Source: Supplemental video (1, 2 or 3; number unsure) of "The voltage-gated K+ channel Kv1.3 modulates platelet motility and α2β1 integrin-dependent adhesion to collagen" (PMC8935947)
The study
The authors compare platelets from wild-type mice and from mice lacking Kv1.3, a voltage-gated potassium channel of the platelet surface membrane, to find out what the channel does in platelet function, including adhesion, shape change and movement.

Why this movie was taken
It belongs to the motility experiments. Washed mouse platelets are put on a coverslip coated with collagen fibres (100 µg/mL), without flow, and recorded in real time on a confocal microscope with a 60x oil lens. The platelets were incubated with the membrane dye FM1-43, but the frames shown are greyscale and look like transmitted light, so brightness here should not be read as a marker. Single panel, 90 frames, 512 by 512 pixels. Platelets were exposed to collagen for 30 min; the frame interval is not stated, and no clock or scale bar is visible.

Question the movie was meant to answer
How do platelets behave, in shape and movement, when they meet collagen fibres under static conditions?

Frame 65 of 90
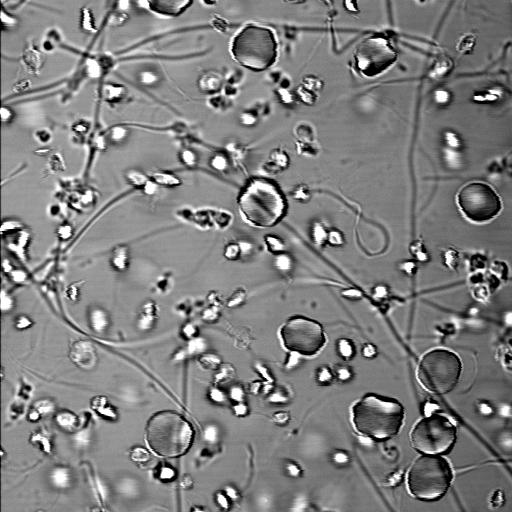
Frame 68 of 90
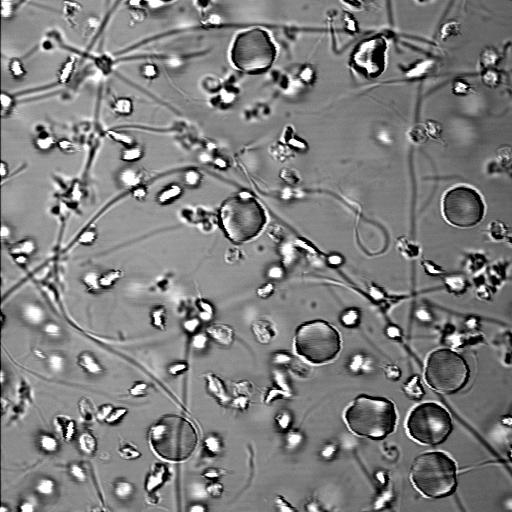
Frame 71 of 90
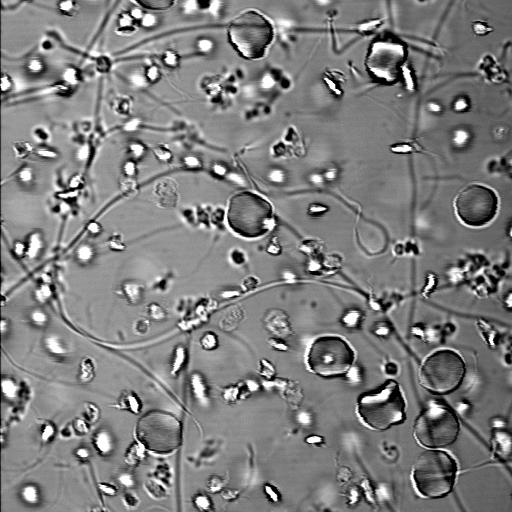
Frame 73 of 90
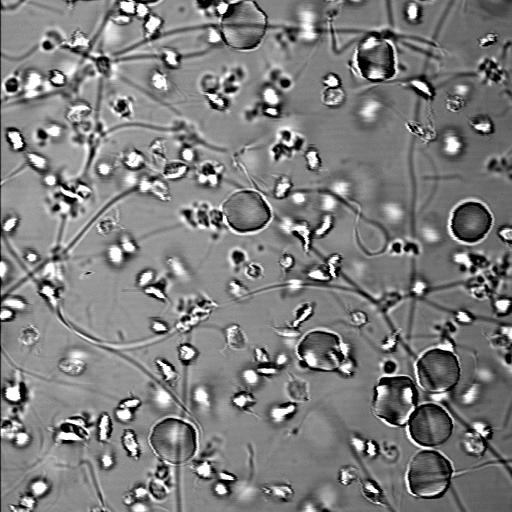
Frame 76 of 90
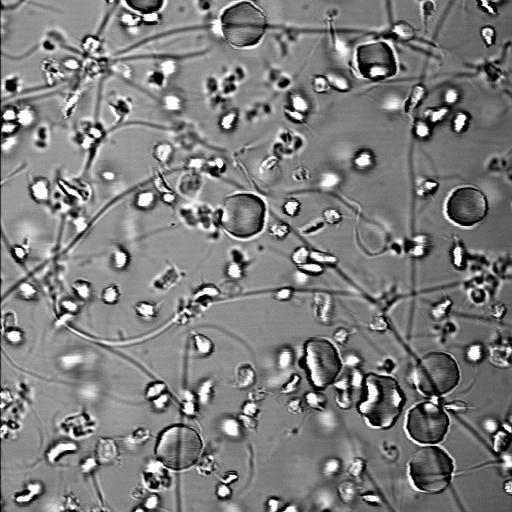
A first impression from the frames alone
Only the fibre span between two platelet anchors is drawn straight. The frames show the arched span flattening gradually while both ends stay at platelet clusters. It then stays straight to frame 90, and the continuation past the left cluster remains a slack curve. Platelets are known to contract attached fibrin. Inference: two separate clusters share tension through one native collagen fibre, and pulling stops once the slack is gone. Settling of the fibre toward the glass would be expected to affect the slack part too, but is not excluded.

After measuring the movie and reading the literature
One collagen span goes straight between platelet clumps
In one movie, an arched collagen fibre held by two clumps of platelets lost its slack and stayed straight, but a second arched fibre held in the same way only flattened by half and then rose again, so this is one example of the fibre pulling that the paper already reports.

What cannot be tested comes first. Nothing in these files blocks myosin or integrins, cuts the fibre, shows its height in z-stacks or marks its length. Contraction is therefore inferred. The count is also small: of two loose spans held between platelet clumps in this movie, one straightened for good. The other lost about half its arch (9.3 to 4.1 px, frames 50-68), rose again to 7.3 px by frame 76-78, and was then deformed by a third clump.

The reported span is real. A loose fibre is caught at right by a platelet knot on the central fibre, swings upward around frames 58-61, and from about frame 69-70 is sharply seen crossing a second cluster at the head of the upright strand. Its arch, about 16-23 px high, disappears mostly in frames 73-78, and the span stays straight to frame 90. Landmarks hold within 2 px, and traced control fibres, one here and three in the other transmitted-light movie, do not straighten.

Two details differ from the first reading. The event is short rather than steady from frame 64. And the continuation past the left cluster stays curved but is not unchanged: its curvature rises from a median of 8 to 12 thousandths per pixel, with slightly overlapping ranges, and it steepens at the cluster.

Why does the span straighten? Its contrast flips from bright to dark between frames 72 and 73, so it also changed height. Simple lowering between fixed ends would not shorten the projected contour, which loses about 5-9 px, but the left end moved about 10 px and its height is unknown. Passive sliding or relaxation is possible too. The best explanation for this one span is still platelet pulling or re-aiming at the left cluster, at about 70%. With red cells as a rough ruler, the slack lost is near one micrometre, like one filopodial pull on fibrin. Shared tension between clusters, and pulling that stops when slack is gone, are not shown: the central fibre beside the knot does not move.

The other movies do not settle it. One is fluorescence; the other, probably the knockout, has stable fibres but no loose two-clump span.

The source paper already says wild-type platelets pull on collagen fibres and knockout platelets less so. Its figure for this experiment shows only platelet paths. Platelet pulling on fibrin is well measured elsewhere. What remains new is one measured example, an undescribed detail of a reported behaviour.

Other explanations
(1) Passive elastic relaxation or sliding through a weak grip (~15%). For: the left part of the same fibre could accept the slack (its length in a fixed window rises 2-3 px); the second span flattens and rebounds without lasting take-up. Against: the left part becomes more bent as the right straightens, a modest change with slightly overlapping ranges. Sliding cannot be measured. (2) Settling toward the glass alone (~10%). For: contrast flips bright to dark at 72-73, as the straightening starts. Against: lowering a constant-length span with fixed ends cannot shorten its projection (geometric inference); but the end at the left cluster was not fixed and its height is unknown, so it is not fully excluded. (3) Drift, splice or focus artefact (~2%): landmarks hold within 2 px; traced control fibres do not straighten. (4) Drag or collisions from settling cells (~3%): could explain the fast sweep at 58-61, less so a shape kept for 12 frames.

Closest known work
Nearest opened: PMC8935947 (source): same movie set and same claim that platelets pull collagen fibres; what is left as new is only the measured single event (slack lost between two clumps, continuation still curved). PMC5668372 (opened passages): platelets and aggregates pull, shorten, kink and hold fibrin fibres with actomyosin; differs in fibrin clots versus native collagen on glass. PMC10877441 (opened passages): myosin inhibition lowers platelet traction on fibrinogen posts; no collagen-fibre displacement in the passages read. Not opened, openings only: PMC4411076, PMC7281675. Fibroblast collagen transport (Meshel 2005) seen only as a reference in a check.

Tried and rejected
Against the reading: the second two-clump span flattened by half and then re-arched; the main central arch became slightly more, not less, arched; no displacement of the central fibre as a tension read-out; contrast flip shows height also changed; left-curvature ranges overlap. Sub-span right of the third clump (frames 81-88) is straight, but the same window was already nearly straight before (0.3-2.8 px), so it is not counted as a repeat. Technical: template matches on the speck and right fibre failed under cells; spline fits at 62 (left), 66, 74, 84 (left) were captured by cells or neighbours; loop-tail control too noisy. The dark knob at x~283 matches a speck on the glass, so it could not serve as a fibre mark. An earlier argument from bending energy is dropped as too weak. Eight literature searches found no closer match (25-27 include unrelated hits).

